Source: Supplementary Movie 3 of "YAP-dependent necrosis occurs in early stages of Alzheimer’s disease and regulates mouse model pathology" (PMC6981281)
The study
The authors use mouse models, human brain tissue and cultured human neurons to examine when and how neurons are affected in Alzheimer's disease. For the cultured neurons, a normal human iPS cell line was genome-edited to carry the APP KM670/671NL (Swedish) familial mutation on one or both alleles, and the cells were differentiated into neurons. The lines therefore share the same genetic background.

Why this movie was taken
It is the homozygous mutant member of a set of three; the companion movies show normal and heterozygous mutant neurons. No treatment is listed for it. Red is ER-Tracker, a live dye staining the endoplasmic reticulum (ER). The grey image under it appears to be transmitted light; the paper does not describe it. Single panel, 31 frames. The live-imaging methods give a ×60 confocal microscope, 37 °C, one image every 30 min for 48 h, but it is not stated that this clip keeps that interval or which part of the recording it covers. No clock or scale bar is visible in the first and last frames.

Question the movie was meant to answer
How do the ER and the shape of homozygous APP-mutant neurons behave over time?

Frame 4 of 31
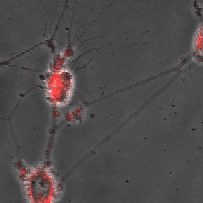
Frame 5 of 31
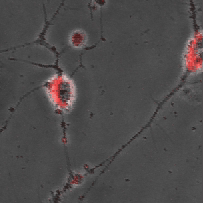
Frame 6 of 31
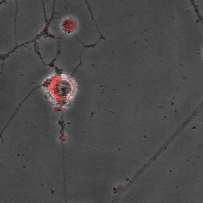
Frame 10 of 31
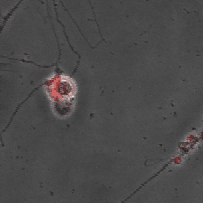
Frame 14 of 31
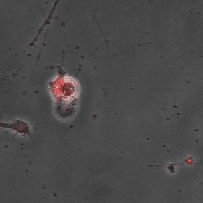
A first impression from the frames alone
A neighbour's process arrives at the severed end of the left process in the frame where the connections fail. In frame 10 the left process is continuous with the soma. In frame 11 its proximal part is missing, and a newly arrived thick neighbour process ends beside the remaining fragment, while the upper branches have broken to beaded remnants. By frame 12 the fragment is gone and a filopodia-bearing process occupies the area. Inference: the neighbour may have pulled, cut or taken over a weakened neurite. The simultaneous upper-branch loss also fits one internal failure, with the neighbour arriving by chance or after the break.

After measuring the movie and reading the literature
Dying neuron's branches break as a neighbour passes
In one swelling neuron, three branches break within the same frame interval while a neighbour's process crosses the middle of one of them, but that piece is not dragged, the other two break away from the crossing, and another swelling neuron loses branches with no neighbour arriving, so the neighbour is not needed to explain it.

The order of contact and breakage cannot be decided from this movie: both fall within one unsampled interval. What follows concerns one neuron and one coincidence.

In frame 10 the left process runs unbroken from the soma to the frame edge. In frame 11 only a middle piece remains, with gaps on both sides. A neighbour's fine tip crosses the middle of the piece and does not end at its broken end. The piece lies where it was, with a median sideways difference of about 0.3 px. Two other branches, upper-left and upper-right, break in the same interval away from the crossing. The bottom process had gone by frame 9 and the upper-middle branch is partly visible to frame 12, so the loss is staggered. Steady brightness and debris argue against an artefact.

The cell was changing beforehand. A bulge is visible in frames 7-10 and red over the nucleus rises overall, with a dip in frame 10.

The main comparison is Movie 9, another untreated homozygous neuron. Two of its three followed processes fade and bead with no neighbour arriving. So, in one of five other movies, branch loss clearly occurs without the proposed cause. The same cell appears in Fig. 10b, where the loss can be seen but is not commented on. It is not an exact match: there, loss precedes a clear bleb, takes several frames and spares a thick process. In normal Movie 1, one neurite touched for several frames stays whole, though it was healthy.

Some measurements favour pulling. The upper-right branch about doubles in length before it breaks. The left process is about 8% longer in frame 9 than in frame 8, possibly because its end point shifted. In Movie 2 one process breaks up while the cell at its far end moves away. Traction on already weakened branches is therefore the strongest rival, about 20%, and has a parallel in torn Drosophila dendrites. Cutting or take-over by the neighbour is about 6%.

The coincidence is seen; the cause is untested. I favour ordinary failure of the processes of a dying neuron, about 70%. Beading, fragmentation and blebbing together are known from other neuron-like cells. No returned passage of the source text or supplements describes neighbour contact. What is left as new is a single chance-compatible event, and I claim nothing about APP-mutant neurons in general.

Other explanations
1. Weakened branches torn by pulling from moving neighbours (about 20%, could act with the first). For: 1 of the 3 branches (upper-right) lengthens from about 39 px (frame 8) to 59 (frame 9) to at least 79 (frame 10; its end was set at the frame edge) and then breaks. The bottom process swings before loss. The left process, retraced to a fixed column, goes 52.4, 52.0, 51.9, 56.1, 54.3 px in frames 6-10, a rise of about 8% at frame 9 that goes against my earlier statement of no stretch, though the end point may account for it. In Movie 2 the one process breaks up as the cell at its far end moves off. Against: straightness of the left process is unchanged (1.02-1.03) and its piece is not displaced.
2. The neighbour's tip cut or took over the left process (about 6%). For: it crosses in the frame of the break. Against: 1 piece broken on both sides away from the crossing, and 2 uncrossed branches failing too. A neighbour process lying over the bulge in frame 22 causes no visible change, but the cell is then probably dead, so this is weak.
3. Focus, drift or display artefact (about 3%): steady brightness and debris.

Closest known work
Nearest for neurite failure: PMC3674721 (opened, passages): SH-SY5Y cells with beaded, fragmented neurites and blebbing. Same: beading and fragmentation in failing cells. Different: a toxic treatment, no neighbour contact.
PMC9856751 (opened, passages): Drosophila dendrites become fragile and are torn by tissue movement during pruning. Same: weakened process plus outside pull. Different: developmental, living cells; nearest to rival 1.
PMC10329692 (opened, passages): ethanol-stressed neuronal lines show neurite retraction and blebbing. Different: retraction rather than breakage in place.
PMC5478281 (opened, passages): axon shafts in culture zip and pull on one another. Same: contact and tension are ordinary. Different: no severing in the passages read.
PMC11012149 (opened, passages): review of this necrosis; no live breakage in the passages read.
PMC6981281 (opened): the source paper; ballooning and necrosis.
Left as new: only the single coincidence of a crossing neighbour, with no shown cause.

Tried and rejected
Automatic bulge-edge position: unstable in frames 5-6 because the bottom process lies there; bulge timing rests on images. Route tracing in main frames 12-13 took detours. Registration of frame 8 gave an 8-px jump and is dropped. Movie 2 process tracing: mean darkness falls from 13-22 in frames 10-14 to about 7 after frame 22, but the dark fraction stays near 0.6 because the route finds debris, and it was not tested on an empty field, so only the images are used. Literature: 7 searches gave no case of a neighbour cutting or towing a neurite in such cultures; absence from these searches is weak evidence.

